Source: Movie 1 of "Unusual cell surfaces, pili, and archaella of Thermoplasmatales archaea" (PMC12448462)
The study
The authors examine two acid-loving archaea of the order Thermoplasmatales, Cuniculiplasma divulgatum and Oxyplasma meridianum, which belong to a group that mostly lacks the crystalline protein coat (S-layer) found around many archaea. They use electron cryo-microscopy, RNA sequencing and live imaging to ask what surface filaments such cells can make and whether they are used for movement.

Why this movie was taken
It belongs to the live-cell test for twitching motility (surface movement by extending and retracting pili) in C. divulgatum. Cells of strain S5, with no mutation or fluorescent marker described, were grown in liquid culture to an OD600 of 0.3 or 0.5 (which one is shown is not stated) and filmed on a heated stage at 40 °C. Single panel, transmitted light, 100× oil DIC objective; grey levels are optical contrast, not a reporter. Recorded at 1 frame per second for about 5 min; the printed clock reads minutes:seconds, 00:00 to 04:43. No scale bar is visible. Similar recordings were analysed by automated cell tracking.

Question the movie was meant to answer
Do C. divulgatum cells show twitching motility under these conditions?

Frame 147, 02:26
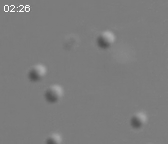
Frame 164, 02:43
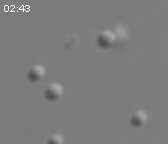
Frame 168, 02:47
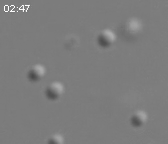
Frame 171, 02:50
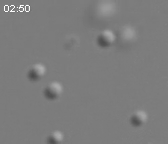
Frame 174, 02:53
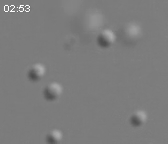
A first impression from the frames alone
A wandering cell is captured and its lateral fluctuations shrink in stages. Seen: the cell wanders around and across the uppermost cell until about 02:58. It then stays about two widths away, with second-to-second steps falling from about 0.4 cell widths before 03:02 to about 0.2, then about 0.1 after 03:14, and about 0.04 near the end. Established: more or shorter contacts reduce the thermal motion of a tethered particle. Inference: this may be adhesion maturing from one flexible contact to several, in a cell with no S-layer whose filaments must be rooted in the membrane. It is a single event, and the contact is invisible. Near-surface drag alone would slow steps but should not hold the position for over 90 s.

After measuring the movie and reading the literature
One floating archaeal cell lands and quiets
In one film, one floating acid-loving archaeal cell hovered beside an attached neighbour and then settled over about 100 seconds, its jiggling shrinking with at least one sudden drop, close to a faint thread-like mark that was visible before it arrived; what held it was not seen.

What cannot be tested comes first: nothing in these files identifies what holds the cell, and the event is one cell in one film. No killed or pilus-free control exists, and neither Oxyplasma movie has a comparable landing.

In this film of Cuniculiplasma divulgatum on warm glass, about eight floating cells pass through for two frames or more and one stays. It arrives at 02:26, hovers beside the uppermost attached cell, and from about 03:02 remains some two cell widths away. Its step per second falls from about 12 px on arrival to 6-7.5 px while hovering, 3.4 px at frames 183-195, 2.0 px by 200 and 0.77 px at the end, for a cell 20 px wide. Attached neighbours mostly step 0.3-0.7 px. The fall is not better measurement: precision is 0.03-0.08 px for blurred and sharp images.

The drop between frames 183 and 197 is abrupt. Using one tracker throughout, sudden changes describe the track better than exponential, sigmoid or cubic decay, and none of 60 smooth simulations matched. The cell brightens abruptly at the same times. After frame 184 alone the answer is ambiguous. The motion is tighter than a free walk at 159-182 and 251-284, but not significantly so at 221-250.

Averaging the frames before arrival shows something the reader missed: a faint fixed ridge from the uppermost cell to a small spot. The newcomer ends about 3 px from a static mark; 3-8% of free sites are that close, judged afterwards on one event. An apparent bias of its movement along the ridge vanished as evidence once frames overlapping the neighbour were removed. The ridge could be a pilus bundle, residue or a flaw in the glass.

The source paper shows this same field with the cell's late track (Supplementary Fig. 12a) and says cells adhered without twitching; its tracking selected attached cells. It does not describe the landing in the parts read. Its micrographs show nets of pili, a plausible tether. The physics is known in bacteria: several reversible tethers, and mobile adhesion before immobile adhesion. Tethered Sulfolobus cells have been tracked.

I judge the quieting real and most likely an ordinary tethered landing, about 70%. Pili as the tether, a rising number of contacts and any role of the missing S-layer are untested. What is new is one landing time course in this species, plus a hint, at about 12%, that material already on the glass caught the cell.

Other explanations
1. Capture by material already on the coverslip at the end of the ridge (a sub-case of tethered landing). For: ridge and spot precede arrival and the cell ends near the spot; Supplementary Fig. 1c shows pilus nets and one thicker strand ending at a lumpy body. Against: 1 event judged afterwards, chance 2.7-7.6%. The movement along the ridge direction (ratio 1.57, 1.11-2.28) did NOT survive removal of frames overlapping the neighbour: 14 steps, 1.57, interval 0.85-2.8. The ridge may be a glass flaw. About 20%.
2. Settling and near-wall drag only. For: the cell sharpens as it quiets; confinement is weak in 221-250. Against: 251-284 is far tighter than a free walk, and squared step falls about 60-fold from 159-170 to the end, more than the several-fold rise in drag expected near a wall (established knowledge; not computed, because no scale is given). About 15%.
3. Attachment to the uppermost cell. For: 159-182 is spent beside it. Against: it ends about two widths away. Possible early (about 20%), unlikely at the end.
4. Sharper image giving better centroids: rejected (0.03-0.08 px).
5. Stage drift, duplicated frames or refocusing: rejected.
6. Active pilus retraction: no directed run seen, not excluded at 1 frame/s; about 5%.

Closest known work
Nearest: PMC5491521 (opened): bacteria on glass held by multiple reversible tethers show confined Brownian motion, smaller with stronger adhesion; it restates 'mobile adhesion' before immobility and speculates, with simulation, that tether number rises in that phase. Same: the expected behaviour. Different: cocci, mostly nanometre amplitudes. What is left as new: one time course of a single landing in C. divulgatum, and its closeness to a pre-existing mark.
PMC11178785 (opened): tracked Sulfolobus acidocaldarius on glass, with a tethered subdiffusive population, aapF-deletion cells wobbling around a fixed point, and retractile surface-attached pili up to 14 um. Different: active twitching; no landing time course in the passages read.
PMC12448462 (source, opened): adhesion stated, dynamics not.
PMC4371748 and PMC8975820: seen as search results only, not opened.

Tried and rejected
Centroid noise, stage drift, duplicated frames, refocusing: rejected. Tracker change at frame 182 as the source of the step: rejected by a one-tracker repeat. Contrast jump '28 to 50': corrected to 28 to 44. Movement funnelled along the ridge: dropped, interval includes 1 without overlap frames. Ridge continuing left to the debris: only 0.3 grey levels in the gap, not established. Discrete stages after 197: ambiguous, the two trackers disagree. Bottom-left cell as a second landing: steps 1.1, 1.2, 1.7, 1.9, 0.8, 0.7, 0.8 px per 10-frame block, rising before falling; it touches the edge and a neighbour, not counted. Landings in movies 2 and 3: none found. Micrometres not given: no scale. Identity before about frame 183 rests on nearest-neighbour linking at 1 frame/s; a swap with another floating cell is not fully excluded.

